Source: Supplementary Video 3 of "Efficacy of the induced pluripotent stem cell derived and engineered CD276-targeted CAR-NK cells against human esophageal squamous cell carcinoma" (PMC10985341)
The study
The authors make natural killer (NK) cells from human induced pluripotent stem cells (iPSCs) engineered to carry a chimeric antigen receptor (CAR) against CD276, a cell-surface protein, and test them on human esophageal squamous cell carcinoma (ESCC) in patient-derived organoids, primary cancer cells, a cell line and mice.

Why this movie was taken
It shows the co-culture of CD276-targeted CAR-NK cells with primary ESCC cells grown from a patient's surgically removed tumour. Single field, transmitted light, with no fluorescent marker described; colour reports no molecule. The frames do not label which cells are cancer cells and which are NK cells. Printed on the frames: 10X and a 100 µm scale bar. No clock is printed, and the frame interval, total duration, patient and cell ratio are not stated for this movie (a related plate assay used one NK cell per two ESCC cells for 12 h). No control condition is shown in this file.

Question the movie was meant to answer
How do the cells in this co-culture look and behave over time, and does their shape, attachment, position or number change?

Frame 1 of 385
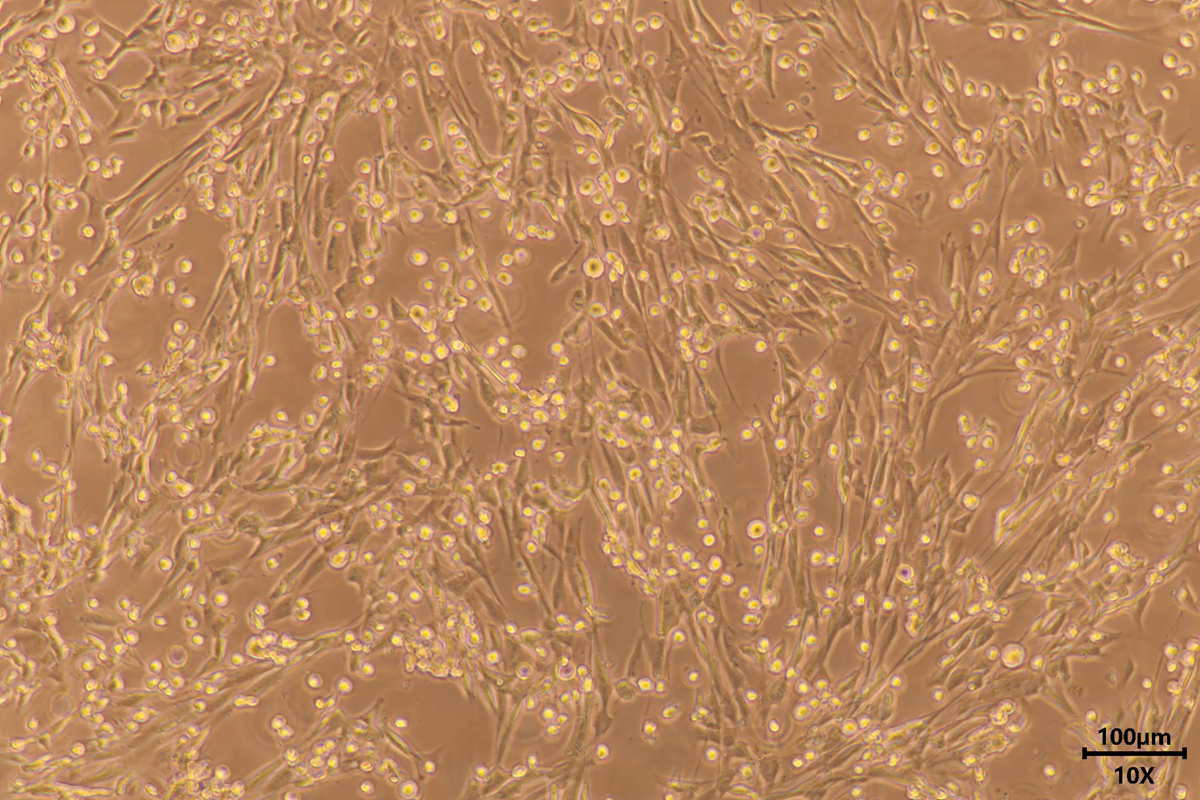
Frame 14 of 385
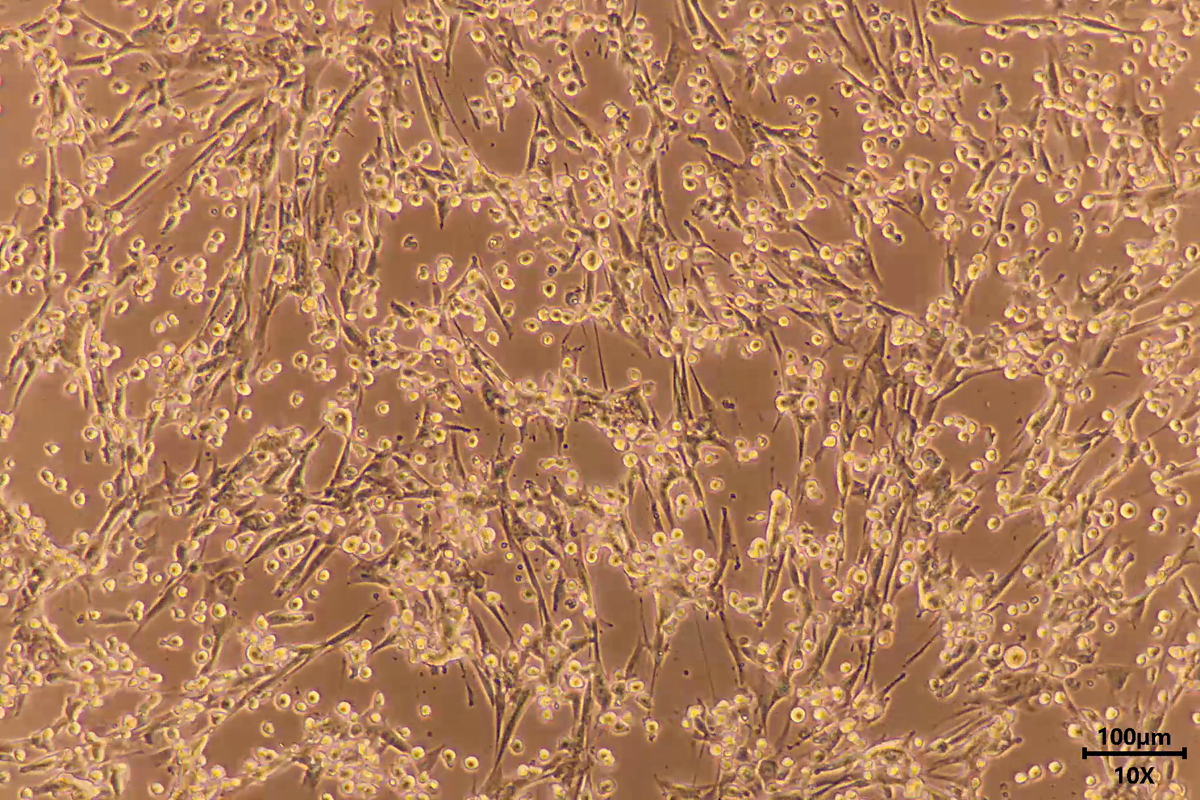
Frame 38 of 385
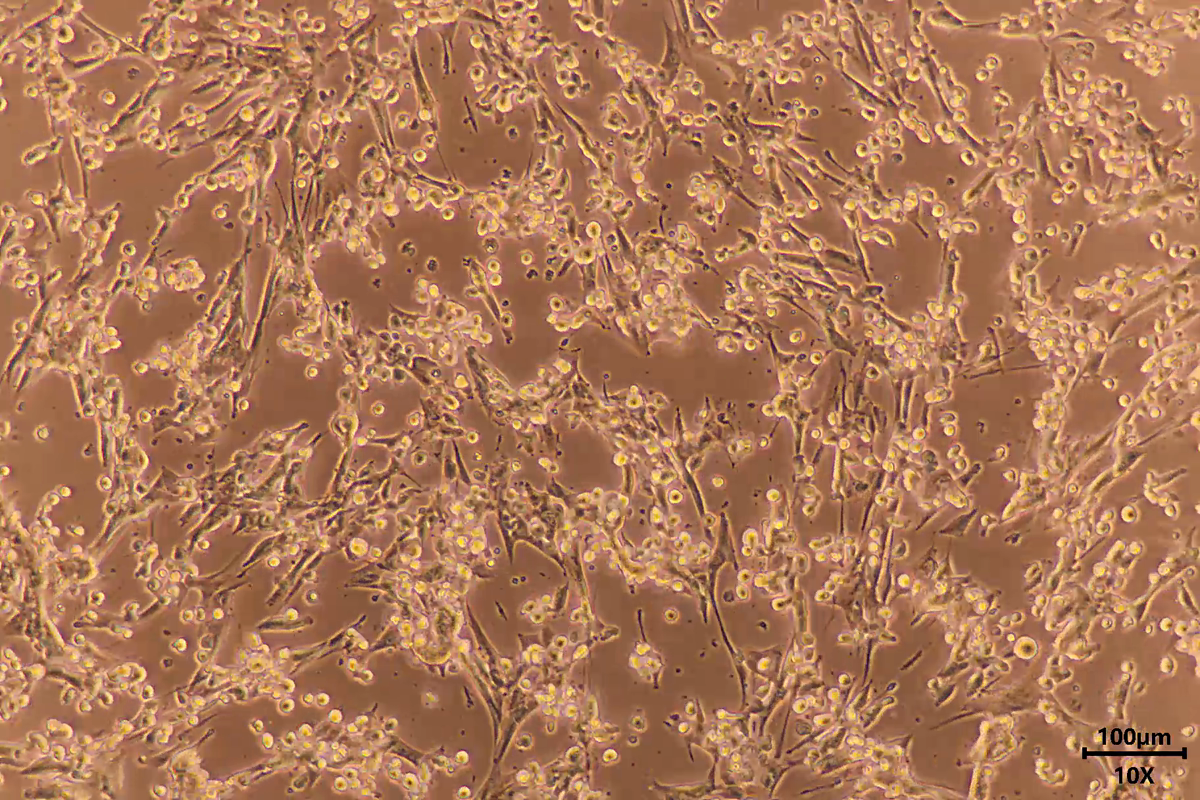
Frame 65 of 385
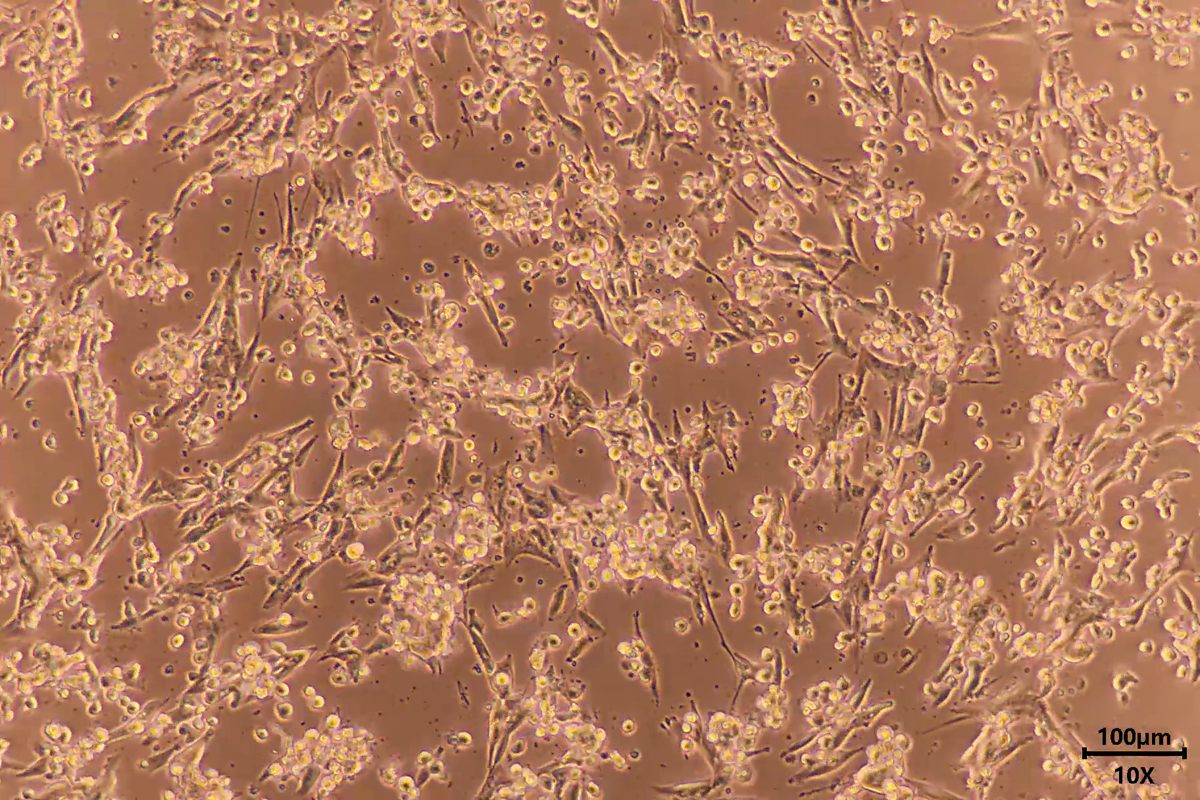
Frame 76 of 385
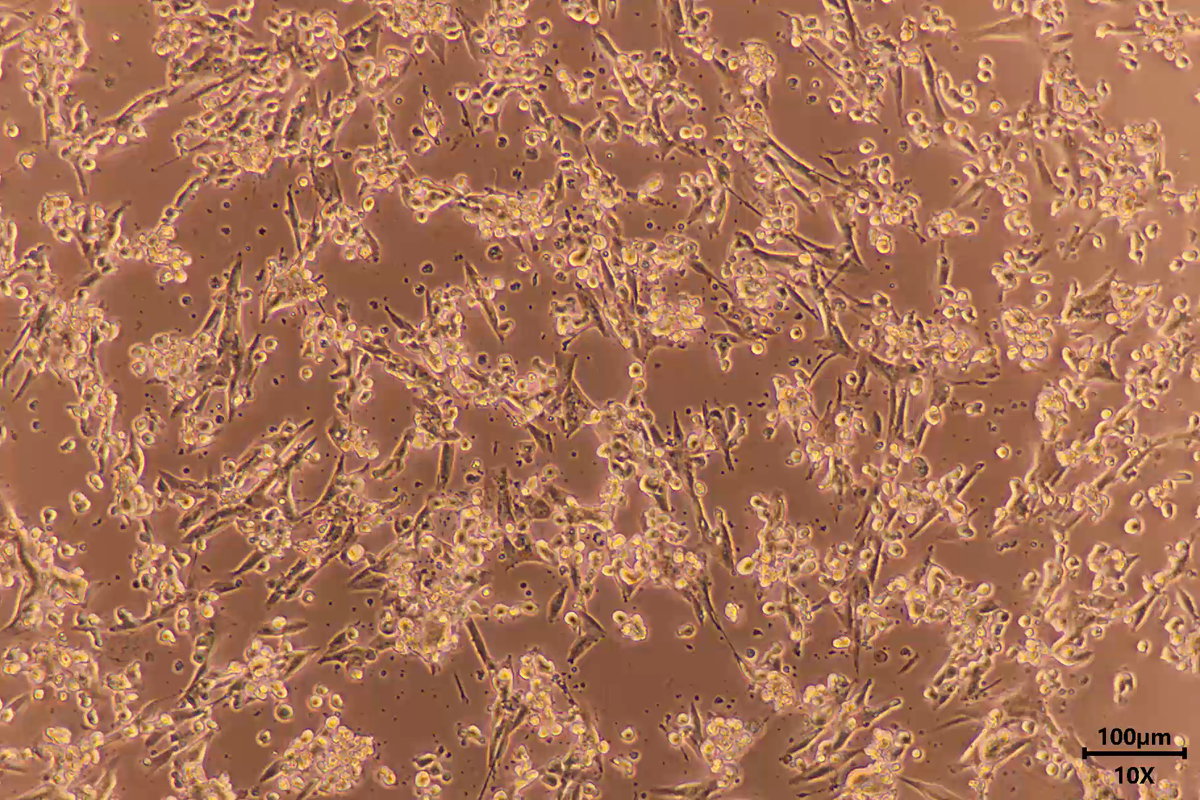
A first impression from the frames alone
The round-cell population appears to grow well beyond its starting number while spread cells disappear. Seen: at frame 1 the round cells are scattered, mostly as singles, over a nearly continuous spindle layer. From about frame 201 the same area holds packed, often multilayered islands that seem to contain clearly more round cells. Exact counts are not possible because cells pile up and focus changes after frame 1. Inference: gathering within the field would not raise the total. The extra round cells could be rounded tumour cells incorporated into the islands, NK cells settling or moving in from outside, or NK proliferation. If many are retracted targets, the islands are mixed bodies of killers and targets, not 'NK clusters', and lost spread area does not mean lost target cells.

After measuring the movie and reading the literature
Round cells double, and settling explains only part
Round cells roughly double in the picture by mid-movie; killer cells still sinking onto the dish explain part of the rise, shrinking tumour cells may explain more, and some of it stays unexplained.

No test available here can tell killer from tumour cell, and no automatic measure shows round cells increasing after frame 11. What follows rests on counting by eye, not blind.

The rise itself is repeatable up to mid-movie. In twelve windows, round bodies went from 126 at frame 1 to 159 at frame 11, 204 at frame 65 and 292 at frame 201, rising in 12 of 12 windows between first and last of these. A second set of windows gave 154 at frame 11 and 288 at frame 201, up in 10 of 12. From 201 to 385 the sets gained 86 and 44, inconsistently, while island area and footprint fell. I do not claim growth after frame 201, and packed cells, fragments and blebs make every late count soft.

Some of the rise is killers still sinking. In the authors' cell-line movie this can be watched: blurred discs come into focus and spots go from 192 to 813 by frame 20, then stay level. The present movie has a few such discs at frames 1 and 2 and none noted from frame 11. So frame 1 is not the true starting number. But settling by frame 11 accounts for only 33 of the 166 bodies gained by frame 201. That went against my first reading, which made settling the main cause.

Tumour cells may supply more. About 65 spindles lay in the windows at the start, and nearly all spindles disappear. Of four spread cells I followed, two shrank and vanished beneath round cells, one was lost, and one was still a spindle at frame 160; none was seen to turn into a round cell. Thus the reader's caution that islands are mixed bodies is seen in two places and inferred elsewhere, and that targets swell the round count is untested.

Taken together, settling and complete rounding leave about 68 of 166 unexplained. Inflow across the edge is small but a lower bound, about 5% by frame 194. Counting error and fragments could fill the gap; so could NK division, which was not seen and not systematically sought. I favour ordinary sources together at about 55%.

The paper gives the movie a caption and no counts. Its primary-cell figure is endpoint viability after washing; Fig 2, Fig 4, Supplementary Fig 1 and Table S1 add no count. The nearest paper opened links NK clusters to proliferation in microwells without tumour cells. What is left is a modest, unlabelled count rise and a warning about the baseline, so I score it low.

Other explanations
NK division (20% as a substantial contributor). For: the unexplained 41% at frame 201; two window sets agree on the rise from 11 to 201. Against: island area falls after 129, Video 2 spots are flat after frame 20; no division was identified, though none was systematically sought. 
Inflow over the field edge. Optical-flow net inflow +5% by frame 194, +13% by 383; a synthetic 2% zoom expected at -0.040 gave -0.034. Fast single cells are missed, so a lower bound. 
Fragments and blebs counted as cells. Small bright bodies and many dark dots build up. Untested without a death dye; likely to inflate frame 385. 
Focus alone: unlikely. By-eye counts at frames 1 and 2 agree (126, 123) although sharpness differs, and the rise continues at stable sharpness. 
Settling alone: rejected by my counts, 33 of 166. 
Gathering alone: would not raise the count in 12 of 12 windows.

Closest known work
Nearest opened: PMC5225448 (passages), NK cells in clusters share IL-2 and show more Ki-67. Same: NK clusters; different: microwells, no tumour cells, labelled. Left as new here: only an unlabelled count rise in a mixed co-culture, cause unknown. 
PMC12047432 (passages): CAR-IL-15 iPSC-NK cells with Ki-67 in tumours; different: IL-15 armoured, in mice. PMC12135394 (passages): CD276 CAR-NK-92; passages returned show no cluster or count kinetics. Abstract only, not opened: PMC11555828 and PMC6491902 (NK expansion with aggregates or NK-NK contact), PMC4649447 (impedance killing assay). Sinking of added effectors and rounding of attacked targets are established knowledge; I opened no paper measuring them in this setting.

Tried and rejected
My first title, that the rise is mostly early settling, is withdrawn: only 33 of 166 by frame 11. LoG counts, yellow-centre spots after frame 1, brightness mask, isolated-object size and autocorrelation spacing (weak second peak 0.01-0.02) do not count round cells reliably. Blind or second-person counting and tracking of divisions were not done.

